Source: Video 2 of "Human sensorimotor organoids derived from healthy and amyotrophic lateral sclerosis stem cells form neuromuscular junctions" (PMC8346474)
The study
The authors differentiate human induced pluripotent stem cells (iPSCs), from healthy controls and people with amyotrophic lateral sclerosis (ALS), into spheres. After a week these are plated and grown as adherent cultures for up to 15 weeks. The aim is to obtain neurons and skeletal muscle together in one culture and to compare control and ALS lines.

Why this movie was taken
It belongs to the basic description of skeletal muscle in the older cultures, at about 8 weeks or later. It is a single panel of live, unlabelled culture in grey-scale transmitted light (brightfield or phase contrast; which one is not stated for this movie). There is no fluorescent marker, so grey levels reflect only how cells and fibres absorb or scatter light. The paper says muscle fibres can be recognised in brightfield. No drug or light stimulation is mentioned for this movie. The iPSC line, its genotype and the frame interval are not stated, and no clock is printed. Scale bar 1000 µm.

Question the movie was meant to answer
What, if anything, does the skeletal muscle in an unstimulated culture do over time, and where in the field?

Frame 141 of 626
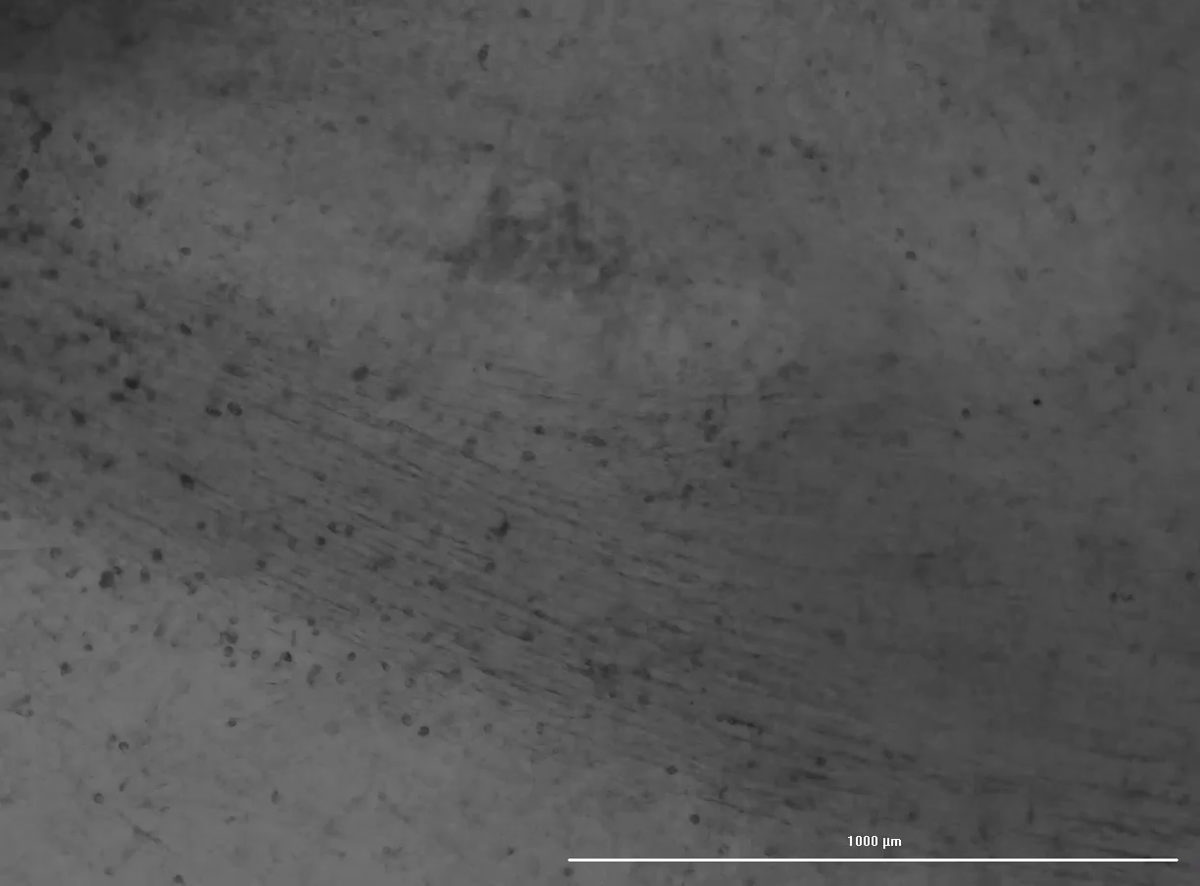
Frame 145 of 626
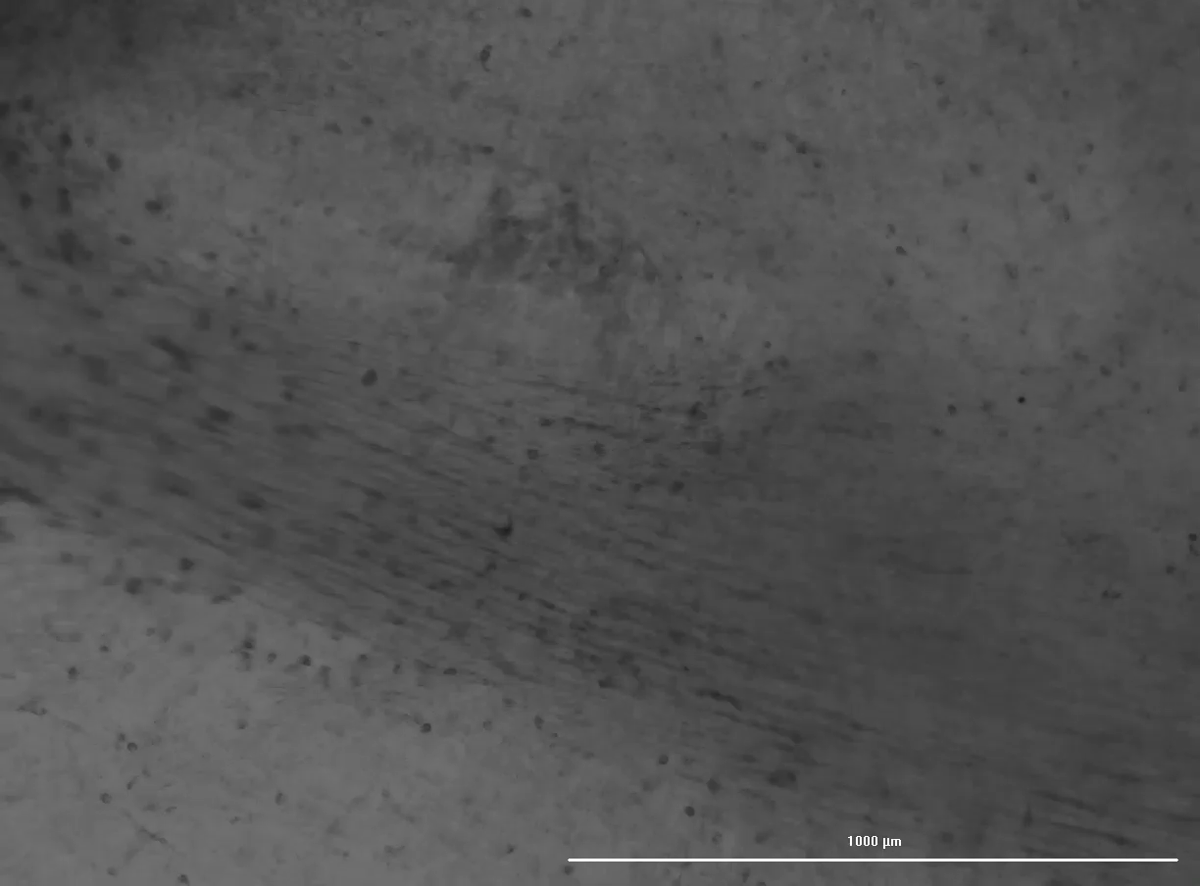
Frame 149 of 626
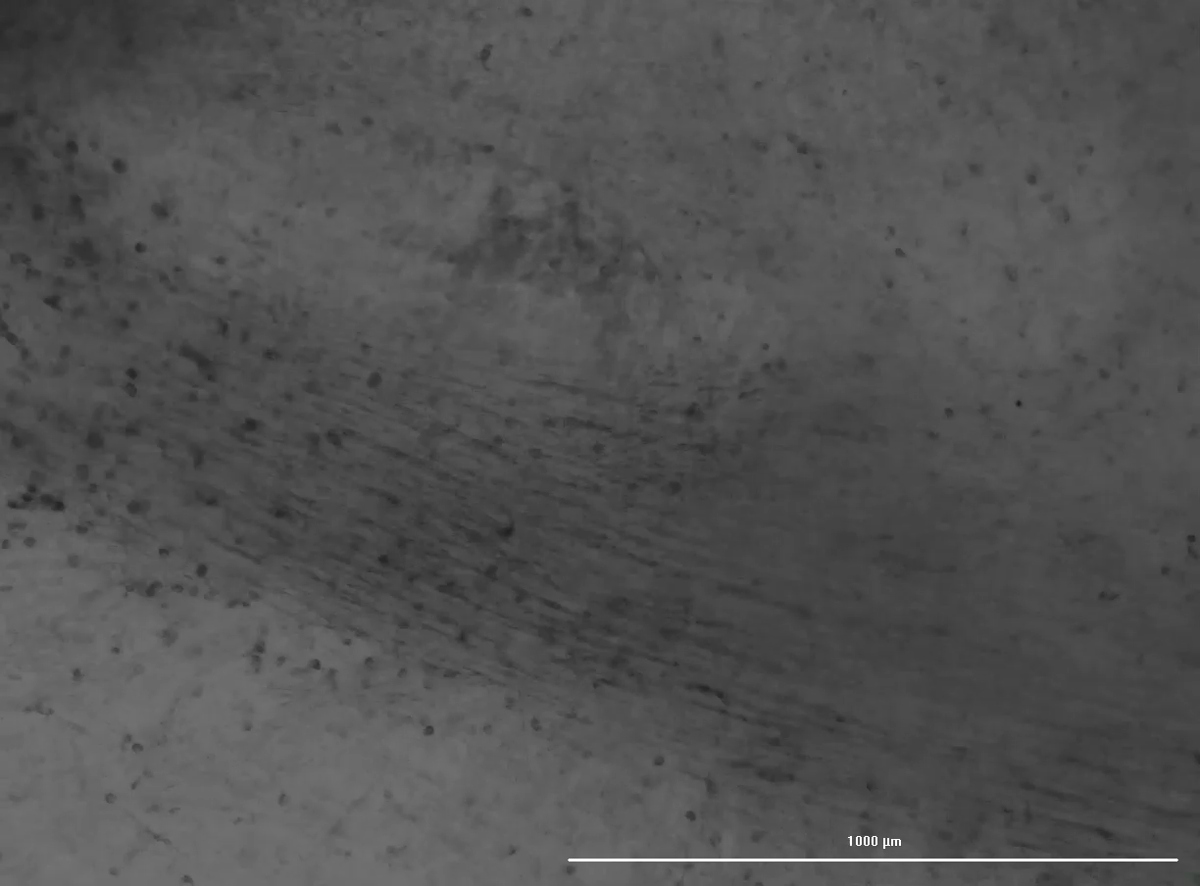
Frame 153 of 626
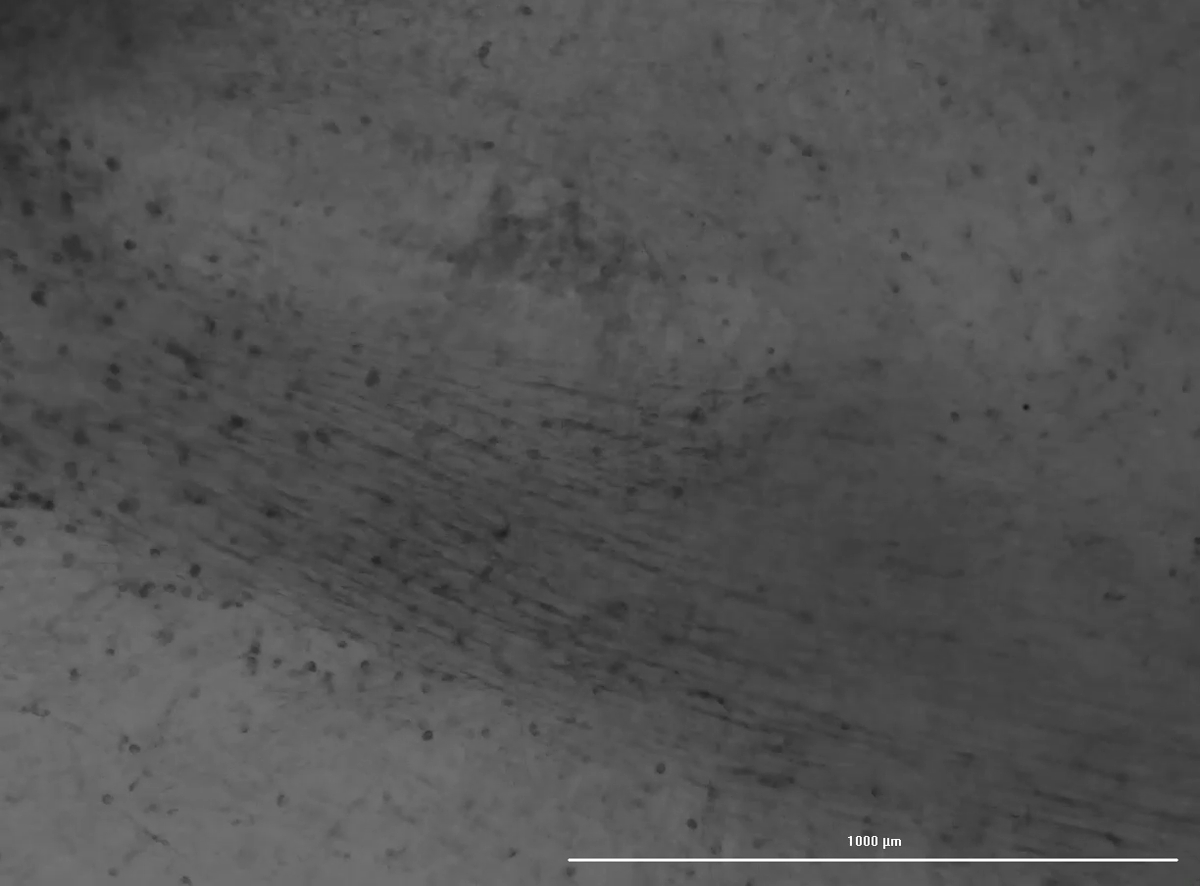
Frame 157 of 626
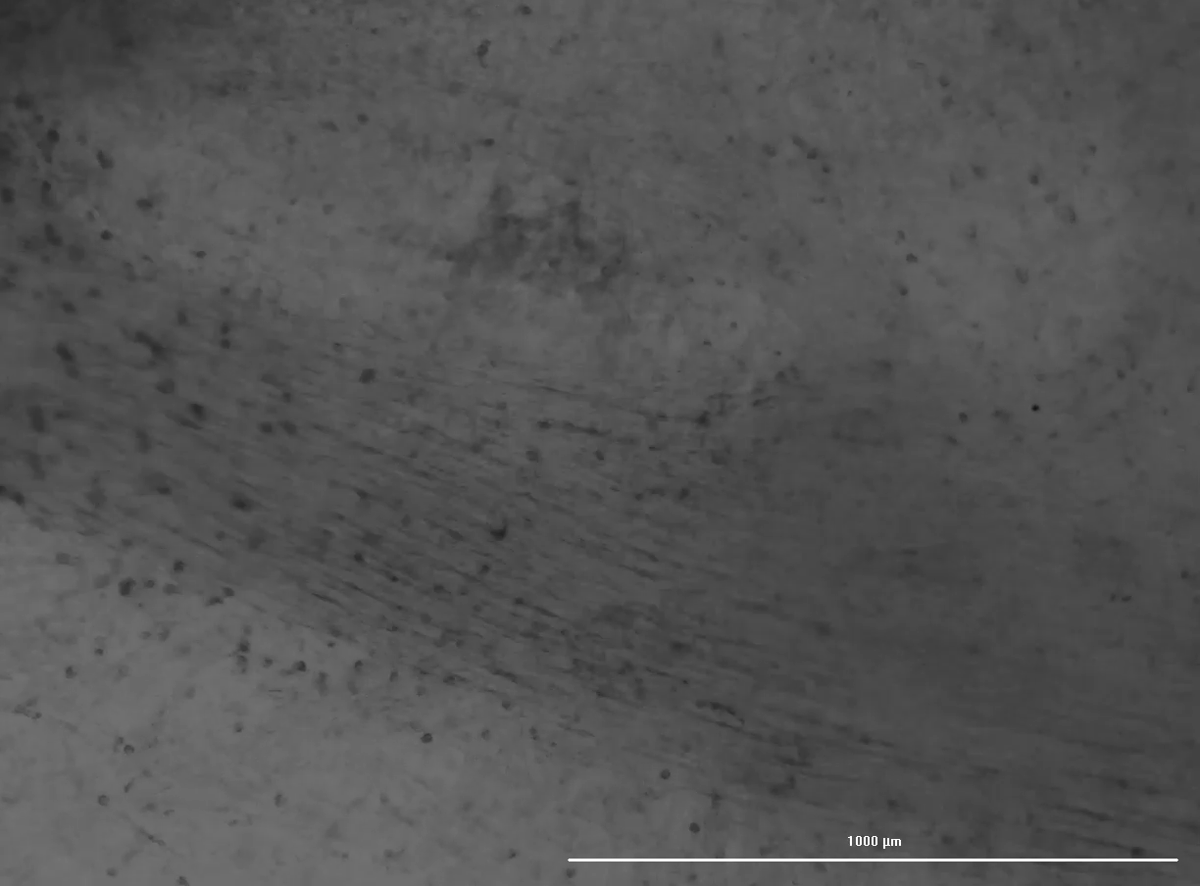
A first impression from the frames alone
Two contractions start almost alike but end very differently: quick recoil, then a long hold and slow release. Seen: the blurred early-shortening frames 145 and 189 look nearly the same, and so do 149 and 193. The first contraction then reverses by 153 and is about 70% undone by 159. The second shortens further in steps to about frame 225 and needs about 200 more frames to relax. Established: repeated excitation before calcium is cleared can fuse twitches, and slowed calcium uptake or cross-bridge detachment prolongs relaxation. Inference: recruitment is similar but the ending differs, through a longer motor-neuron burst, repetitive muscle firing, or prior activity slowing calcium clearance. The same tissue recoiled quickly only tens of frames earlier, so passive viscosity alone is a poor explanation for the slow release.

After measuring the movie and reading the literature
Twitch-like, then long-held contraction in human muscle culture
In one movie of an unstimulated human nerve-muscle culture, a muscle sheet twitched and recoiled, and moments later contracted to a similar early size, shortened further, held, and let go about ten times more slowly.

Not testable here, and so stated first: no nerve, membrane or calcium signal, no drug, no known clock, and only one held contraction. The cause of the slow release is untested.

What is seen is clear. Fifty-three tracked landmarks move toward the middle of the tract. In the first contraction they reach a median 17 px at frame 149 (about 29 um) and recoil at once: 23% undone by 153, 68% by 159. The later one reaches 15 px at 193, begins to relax at 197 in 92% of landmarks, is overtaken by renewed shortening at 201 and 207, holds at 22-23 px until about 243, and takes a median 112 file frames to halve, against 8. Release was slower at all 48 landmarks that could be paired, at least 5-fold and typically 13.5-fold.

This is not a playback effect: the file repeats each real image about 4.4 times, at the same cadence throughout both contractions.

Three of the first reader's points need correction. The starts are alike on the left (10.6 and 10.1 px) but not on the right (18.8 at 145, 8.8 at 189): the right led the first contraction and the left led the held one, so recruitment was not the same. A weaker contraction lies between them (161-183), sparing the left. And release is slow across the field, not chiefly at the crowded end.

My best reading, at about even odds, is ordinary: a short run of contractions, the last re-excited before it could relax, so that responses sum. The dip and renewed shortening support this. The source shows that spontaneous contractions in this system need nerve transmission, but whether firing lasted through the hold is inferred. No steps appear in the release. Slow calcium clearance, different fibres, or muscle firing remain open. Rat motor units lengthen relaxation only modestly with summed force. A fixed spring and dashpot fits poorly, since recoil at the same displacement is 9 times slower; a tissue with memory could explain the tail and the 16% not recovered.

The hold did not repeat: 0 of 4 spontaneous contractions in Video 4 is held, though part of each remains about 16 frames after onset. Video 3 cannot be scored. The paper counts contractions and plots movement per frame, which would miss a hold. The nearest opened paper, PMC8175425, has evoked twitch and tetanus and spontaneous twitches in human motor units. What is left is one spontaneous short-and-held pair: a single case of a known kind.

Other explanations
(a) Slowed muscle relaxation (calcium clearance or cross-bridge detachment) as main cause: 20%. For: smooth, stepless release. Against: in rat motor units relaxation lengthens only modestly with summed force (half-relaxation = 2.40 + 0.35 x force/first twitch, in units of first contraction time), versus 5-fold minimum and 13.5-fold median here; immature human muscle may differ. The intermediate event still fell within about a dozen frames.

(b) Different fibres or starting site in the held event, e.g. a slower or differently innervated set: 10%. For: right led in event 1, left led in the held event. Against: the same 48 landmarks show both endings; but landmarks report pulled tissue, not which fibre is active.

(c) Repetitive firing or depolarisation of the muscle itself: 8%. Untested here.

(d) Passive material behaviour as main cause: 8%. A fixed linear spring-dashpot fits poorly (9x slower recoil at the same displacement). Tissue with memory, whose restoring stress relaxes during a hold, is not excluded and may explain the tail and the 16% not recovered.

(e) Edit, changed frame interval, focus or drift: 4%. Playback cadence constant; opposite ends move toward each other. Acquisition clock cannot be checked.

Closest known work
Nearest, opened (passages): PMC8175425, human 3D motor units with twitch and tetanus profiles, curare-sensitive spontaneous twitches and half-relaxation time. Same: nerve-driven human muscle shows both short and held contractions. Differs: tetani were evoked electrically; spontaneous events described in those passages are twitches. Left as new: only a short and a held spontaneous contraction back to back in the same field, n = 1 pair.

PMC5021327 (opened): rat motor-unit tetani as sums of unequal twitches; relaxation lengthens with force, far less than here; isometric, known stimuli.

PMC13337066 (opened): neuromuscular organoids; relaxation constant after evoked contractions, read as tissue stiffness/viscoelasticity.

PMC10730704 (opened): adherent human self-organising cultures, curare-blocked contraction; no relaxation time course in passages read.

PMC7064368 (opened): neuron-muscle strips; neuronal networks burst synchronously.

PMC13332332 (cramp as failed termination), PMC7198714 (spinal culture bursts): search listing only.

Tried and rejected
Against my reading: right side starts differently in the two events (8.8 versus 18.8 px); no steps after 243; 0 of 4 held contractions in Video 4; part of each Video 4 contraction also remains about 16 frames after onset, so slow tails are not unique to the held event.

Limits: optical flow to a fixed reference aliased in the crowded left end (crowdL 42.7 px at 377) and was dropped there. Of nine hand-picked points, b, d and h jumped to neighbours and did not return; automatic landmarks with a return criterion replaced them. That criterion excludes points that failed to return, so residual shortening may be underestimated and the dense core is under-sampled. Event 1 half-decay leaves out 5 of 53 landmarks (amplitude too small or not halved by 185), which may shorten it slightly. Checks failed or returned nothing. A corner-edge measure on Video 3 was uninformative. Spatially staged release tested by half-decay against x: not found (r=0.08).

